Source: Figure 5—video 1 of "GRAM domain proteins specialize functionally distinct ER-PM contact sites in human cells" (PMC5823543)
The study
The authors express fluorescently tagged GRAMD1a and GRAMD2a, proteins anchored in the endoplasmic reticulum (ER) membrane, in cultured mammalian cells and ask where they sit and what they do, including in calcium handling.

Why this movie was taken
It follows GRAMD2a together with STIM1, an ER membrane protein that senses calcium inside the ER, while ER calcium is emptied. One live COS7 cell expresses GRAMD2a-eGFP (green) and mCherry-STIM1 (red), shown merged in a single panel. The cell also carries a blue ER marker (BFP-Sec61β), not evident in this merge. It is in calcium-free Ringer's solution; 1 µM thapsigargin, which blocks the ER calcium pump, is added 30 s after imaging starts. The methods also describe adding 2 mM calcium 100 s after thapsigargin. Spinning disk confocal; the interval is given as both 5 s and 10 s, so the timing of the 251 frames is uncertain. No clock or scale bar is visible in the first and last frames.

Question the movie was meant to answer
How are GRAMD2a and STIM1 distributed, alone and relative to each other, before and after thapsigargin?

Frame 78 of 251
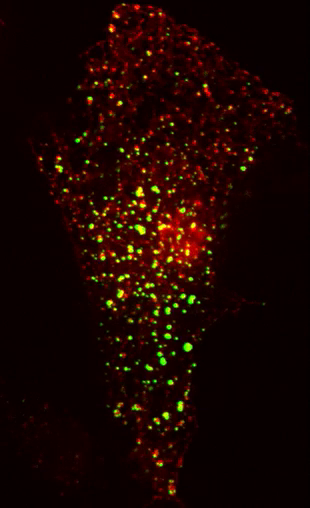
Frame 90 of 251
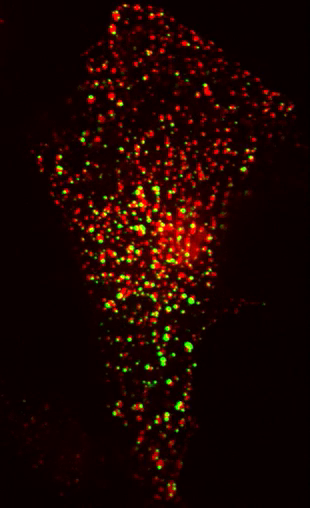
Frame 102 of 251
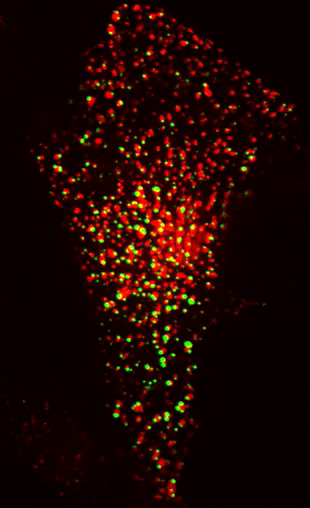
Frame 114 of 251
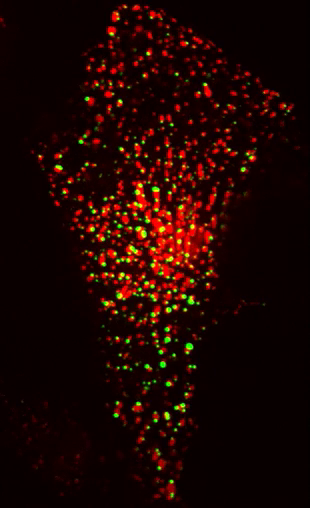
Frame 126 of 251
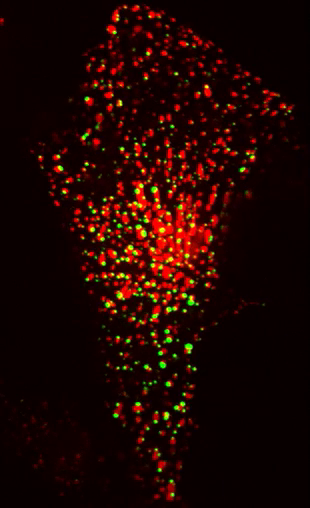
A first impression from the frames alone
STIM1 first fills GRAMD2a patches, then the two proteins unmix into adjoining domains. Seen: at frames 72-79 STIM1 appears inside existing GRAMD2a patches and overlap is greatest. By frames 86-102 the same patches have notched or split into smaller GRAMD2a spots on the edges of STIM1 clusters, and the pattern then lasts to frame 251. Established: STIM1 and phosphoinositide-binding tethers can share ER-plasma membrane contacts, and sorting within contacts has a precedent. Inference: entry and sorting may be separate steps, with sorting beginning only when STIM1 becomes dense or the membrane lipids change. STIM1 lies on different sides of different patches, so one fixed channel offset cannot explain it.

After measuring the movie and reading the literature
STIM1 enters GRAMD2a patches, then sits beside them
In the two filmed cells, emptying the internal calcium store makes STIM1 gather in patches already marked by GRAMD2a, and then most patches show the two proteins only partly overlapping, side by side, which is what the source paper itself reports.

GRAMD2a holds patches of the endoplasmic reticulum against the plasma membrane, and STIM1 moves to such patches when the reticulum loses calcium. The first reader saw STIM1 enter GRAMD2a patches and the two then separate. The separation is confirmed in both filmed cells; splitting of GRAMD2a patches is not. The source paper already reports the sequence.

Some tests went against the stronger reading. Video compression makes green patches look partly red: simulated without any STIM1 clusters, it gives a correlation of 0.81. Resting overlap is therefore unreliable, and the correlation rise during entry is not significant in the second cell (35 of 56 patches). Larger patches with two GRAMD2a peaks rise from about 0.2 to 0.48, but an early frame gives 0.31 and the second cell shows no clear change. GRAMD2a loss hardly follows STIM1 within patches.

Entry is better shown by timing. Where it could be timed, STIM1 reached half its rise in the patch core before the ring in 75 of 94 patches, and in 23 of 26 in the second cell.

Separation is clear. Local correlation falls in 185 of 209 patches between frames 72-77 and about frame 110, and in 48 of 56 in the second cell. It happens in the top, middle and tip. STIM1 that stayed centred would have raised the correlation to 0.98 in simulation. When STIM1 is held to a constant area, overlap still drops from 0.70 to 0.39 against a chance level near 0.24. It is incomplete: 48 of 209 patches remain well correlated at the end. In the main movie the channels stay registered and the field is still; the second movie moves more.

The 251 frames are about 42 distinct images. One field jump, in both movies, suggests a 10 s interval if it marks thapsigargin.

The paper states that STIM1 first co-localizes with GRAMD2a, then resolves from it in a shared contact, and proposes microdomains within contacts. Figure 5C displays a notched patch and later flanking STIM1; the supplement adds examples. A 12-cell table has STIM1 overlap peaking at 77% and falling to 36%, while GRAMD2a overlap does not fall. The lipid-binding mutant was tested. The nearest other paper opened sorts STIM1 around E-Syt1.

The cause is untested. STIM1 spreading beside GRAMD2a fits better than expulsion. STIM1 density, lipids and calcium add-back cannot be told apart here. I score this low because it is the authors' own finding.

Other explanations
1. Channel misregistration: unlikely (0.03). No global shift after k12, scattered directions.
2. Dilution only, more STIM1 area and no sorting: unlikely alone (0.10). Overlap falls at fixed red area. It does explain much of the fall in STIM1-with-GRAMD2a, and the authors' GRAMD2a-with-STIM1 measure does not fall.
3. Compression or bleed-through: explains the high overlap before TG (simulated 0.81 without STIM1) and so weakens the entry step. It raises correlation in every simulated case, so it cannot make the late separation (0.04 as the whole explanation).
4. Movement between sequential channels: unlikely in the main movie (0.03; drift <=0.25 px per step). Less well excluded in video 2, where later jumps reach 1.75 px.
5. Calcium add-back: Methods put 2 mM calcium 100 s after TG, about k13 if the interval is 10 s, close to onset in the main movie. No second jump there; video 2 separates about 3 images later; Figure 5D is labelled calcium depletion at 300 s. Cannot be excluded (0.15).
6. Two overexpressed proteins competing for space: not testable here; a possible mechanism, not an alternative to the observation.

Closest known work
PMC5823543 (source, opened): same proteins, cell and sequence, same conclusion; nothing is left as new in the main claim beyond per-patch counts and nulls.
PMC6408583 (opened at passages): STIM1 puncta rearrange into rings enclosing E-Syt1 puncta. Same: sub-contact sorting of STIM1 from another ER-PM protein. Differs: E-Syt1, HEK293, after calcium entry, ring geometry, TIRF-SIM.
PMC8995094 (opened at passages): tethers set cortical ER gap distance and limit calcium entry; background only, no GRAMD2a sorting in the passages read.

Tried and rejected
Whole-image Pearson correlation alone: mixes in dilution and background. Correlation rise as evidence of entry: rejected, since compression alone gives 0.81 and video 2 is not significant. Whole-cell count of green components: too noisy. Expulsion of GRAMD2a: not adopted. Entry-before-separation from fixed thresholds (81% of 124 patches): thresholds not comparable. Density trigger: weak and partly built in. Global channel shift and drift: rejected in the main movie. Searches surfaced no other GRAMD2a/STIM1 sorting paper.

